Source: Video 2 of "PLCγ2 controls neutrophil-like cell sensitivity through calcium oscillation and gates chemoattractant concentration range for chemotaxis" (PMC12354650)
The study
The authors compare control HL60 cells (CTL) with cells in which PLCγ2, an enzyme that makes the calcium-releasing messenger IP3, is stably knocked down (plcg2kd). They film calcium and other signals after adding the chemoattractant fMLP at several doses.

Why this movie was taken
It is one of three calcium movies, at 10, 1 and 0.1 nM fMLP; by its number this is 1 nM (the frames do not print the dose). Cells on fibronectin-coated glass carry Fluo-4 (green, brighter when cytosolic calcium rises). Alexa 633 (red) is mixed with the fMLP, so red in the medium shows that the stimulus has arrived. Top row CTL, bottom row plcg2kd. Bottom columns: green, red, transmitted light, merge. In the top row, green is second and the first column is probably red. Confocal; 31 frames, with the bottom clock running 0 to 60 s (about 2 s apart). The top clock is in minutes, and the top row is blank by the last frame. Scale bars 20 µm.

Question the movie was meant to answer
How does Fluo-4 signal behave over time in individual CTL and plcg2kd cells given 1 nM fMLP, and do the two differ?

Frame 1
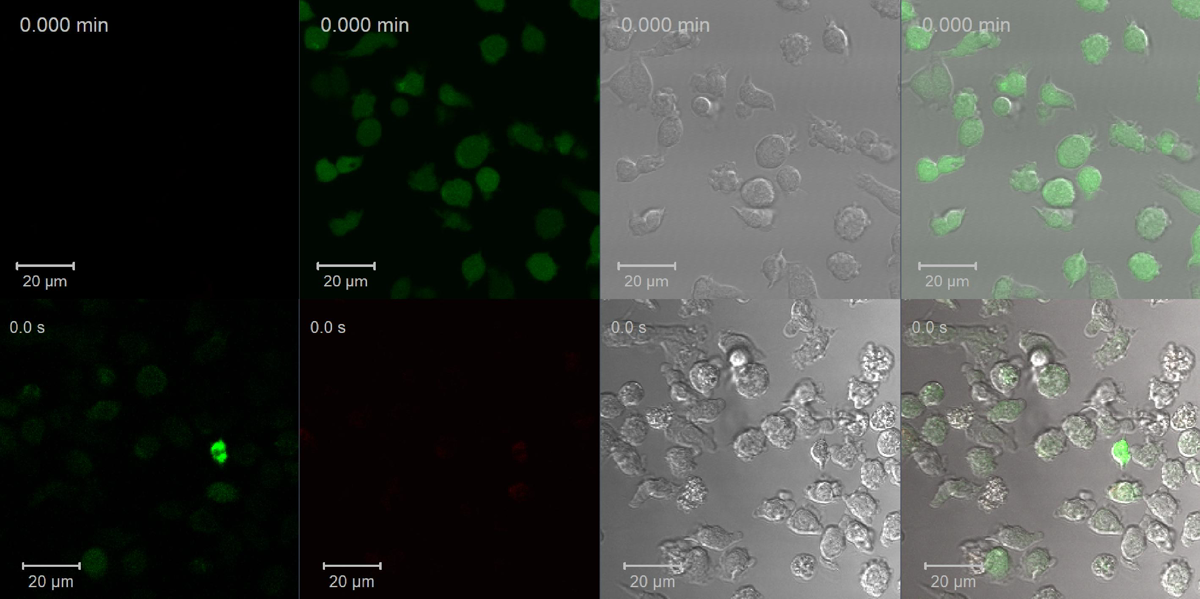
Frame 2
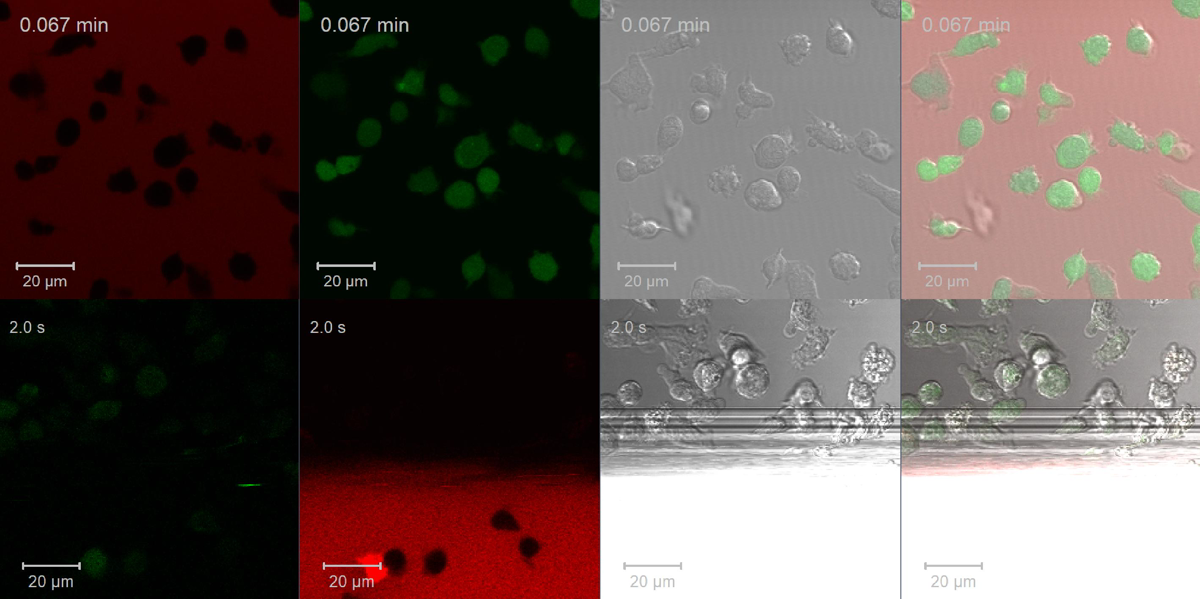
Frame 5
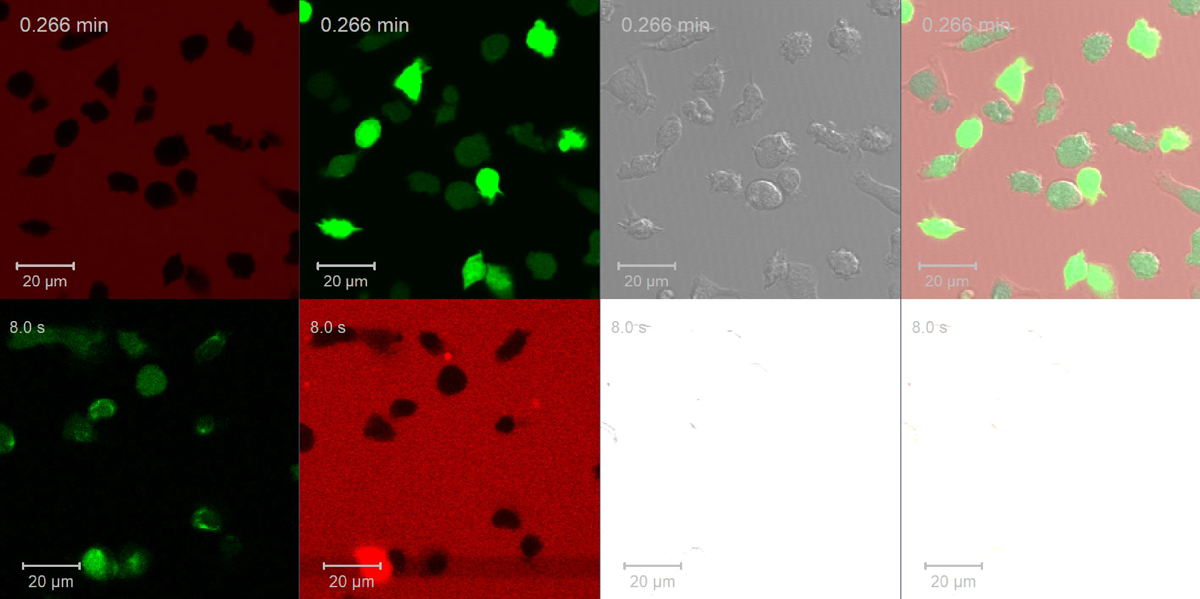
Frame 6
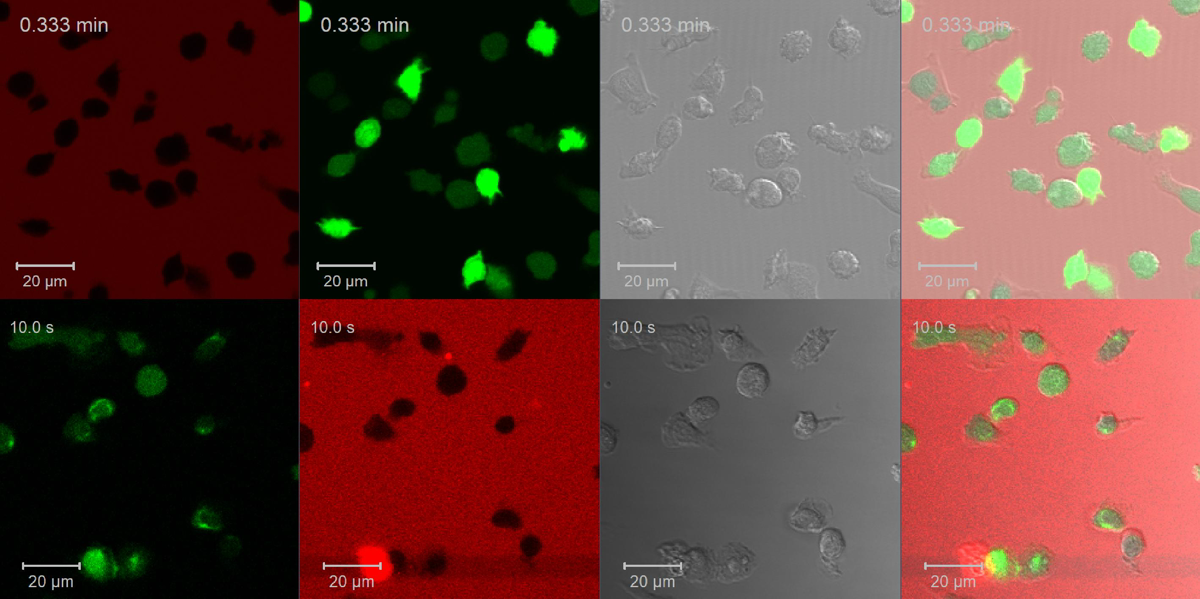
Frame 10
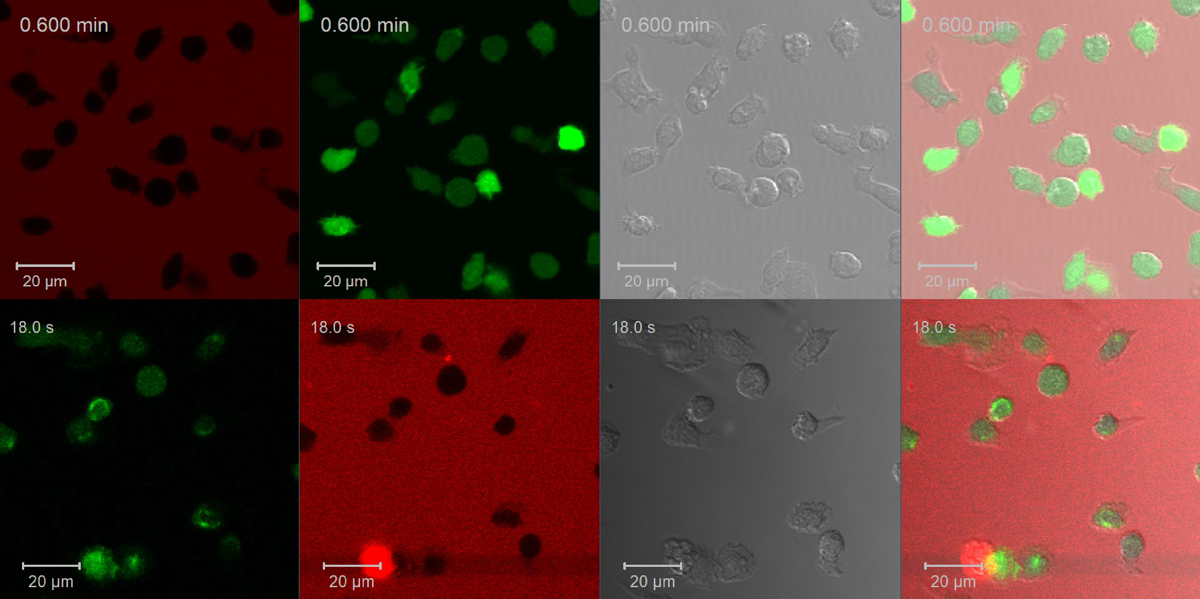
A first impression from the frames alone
The knockdown recording may not be a 1 nM recording. From the earlier notes: this row matches, frame for frame, the bottom row of the paper's 10 nM movie; this cannot be rechecked from these frames alone. Seen here: the rows differ in clock unit, frame interval (4 s against 2 s), Alexa level, Fluo-4 background and length. Inference: they are not a matched pair, and a dose-response conclusion drawn from this row is insecure.

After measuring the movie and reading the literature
The 1 nM knockdown movie shows 10 nM cells
The knockdown half of the movie labelled 1 nM is the same recording, frame by frame, as the knockdown half of the 10 nM movie, while the paper's printed 1 nM figure shows a different knockdown recording, so the supplementary movie was probably put together with the wrong clip.

Video S2 is meant to show how control and PLCγ2-knockdown HL60 cells raise calcium after 1 nM fMLP. Two things could not be tested: the dose itself, which needs acquisition metadata, and the cause of what follows. Figure matches were made by eye.

The knockdown row of S2 is not an independent recording. After a single 3% rescaling, 31 of 31 frames match the same-numbered frames of the knockdown row of Video S1, the 10 nM movie (r 0.965-0.997 in three channels), and the best match is always the same frame. Differences between consecutive frames also match (0.74-1.00) and fall to about zero when the movies are shifted by two frames. Calcium traces agree in 9 of 9 cells. Of 45 row pairs from S1-S5, only this one stands out (0.982; median 0.575).

Which dose is right? The paper's figures favour 10 nM. Figure 1A, labelled 10 nM, shows this recording turned by 90 degrees and cropped differently, including the partly red frame at 2 s and white-saturated transmitted light at 4 s. Figure 1C, labelled 1 nM, shows other knockdown cells with dim dye and 4 s timing like its control, and the upper row of S2 is that control. In the movie, 9 of 9 knockdown cells rise between 2 and 4 s and 8 of 9 dip at 36 s and rise again. The 10 nM traces in Figure S1B do the same on a 2 s grid. The 1 nM traces are on a 4 s grid and share no dip, and only 1 of 14 rises by 4 s. That one trace, and the one movie cell without a dip, are exceptions to the pattern.

The first reader was therefore right about the row, and right that the rows are not a matched pair: 4 s against 2 s frames, 18 against 31 frames, dye 56-69 against 98-191. A comparison made from this movie sets controls labelled 1 nM against knockdowns labelled 10 nM elsewhere. The wider worry is not borne out: the printed montage, bar plot (Figure 1D) and single-cell plots for 1 nM appear to use another recording.

A clip mix-up during assembly is the likeliest cause, by inference. Other clerical slips fit that: Figure S1 points to Video 8, which is not a calcium movie; the caption gives 50 µm bars where frames show 20 µm; cell numbers differ between Figures 1B and S1. Intent cannot be judged. The text does not mention the reuse, and a PMC search found no correction. It is a known kind of error, simple duplication (PMC4941872); it matters to anyone reusing the video, and holds no new biology.

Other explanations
(a) The recording is really 1 nM and S1, Fig 1A and the Fig S1B 10 nM panel are wrong: about 4%. For: dose is not printed on frames and no metadata exists here. Against: three items agree on 10 nM, and Fig 1C gives a separate 1 nM kd recording matching its CTL in interval and Alexa level.
(b) Two independent recordings that look alike: under 0.1%. Against: difference-image match and best-match index in 31/31 frames, 9/9 cell traces.
(c) A codec or decoding artefact: under 0.1%. Against: the two files differ in layout, scale and CTL row; the match is confined to the bottom row.
(d) The published 1 nM numbers themselves use the duplicated row: about 5%. For: the text cites S2 as the complete set for Fig 1C. Against: Fig 1C, Fig 1D and Fig S1B 1 nM are on a 4 s grid and the kd cells in Fig 1C are different. Subsampling a 2 s clip could give a 4 s grid, but would put the rise at 4 s in 9/9 cells; only 1 of 14 plotted traces rises that early.
(e) Deliberate reuse: not testable from images; no claim.

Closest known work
PMC12354650 (opened; source): same recording, labelled 10 nM in Fig 1A and S1; does not note its reuse in S2.
PMC4941872 (opened, passages; Bik et al. 2016): 'simple duplication', identical panels in one paper standing for different conditions, described as the category most likely to be honest error. Same kind; what is left as new is only this instance, in a supplementary movie row.
PMC9630474 (not opened; seen in search): related chemoattractant-sensitivity study, not tested for image overlap.
Search for a correction to the source found none; PMC only, so a notice elsewhere is possible.

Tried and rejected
Raw correlation without rescaling could not separate rows: 0.82-0.91 for S1/S2 bottoms but 0.81-0.95 for S2/S3 bottoms, because panel layout dominates; replaced by registered per-channel and difference-image tests. Template scores of 0.80-0.88 at scale 0.70-0.74 rejected as texture-poor matches at or near the edge of the scale range. The kd rise at 38-42 s (8 of 9 cells) was not read as calcium oscillation: it is nearly synchronous and medium Alexa rises too (98 to 140 over 38-44 s), so a focus or flow disturbance is possible. An earlier publication of the clip (paper's ref 20) was not found in the PMC search and remains untested.

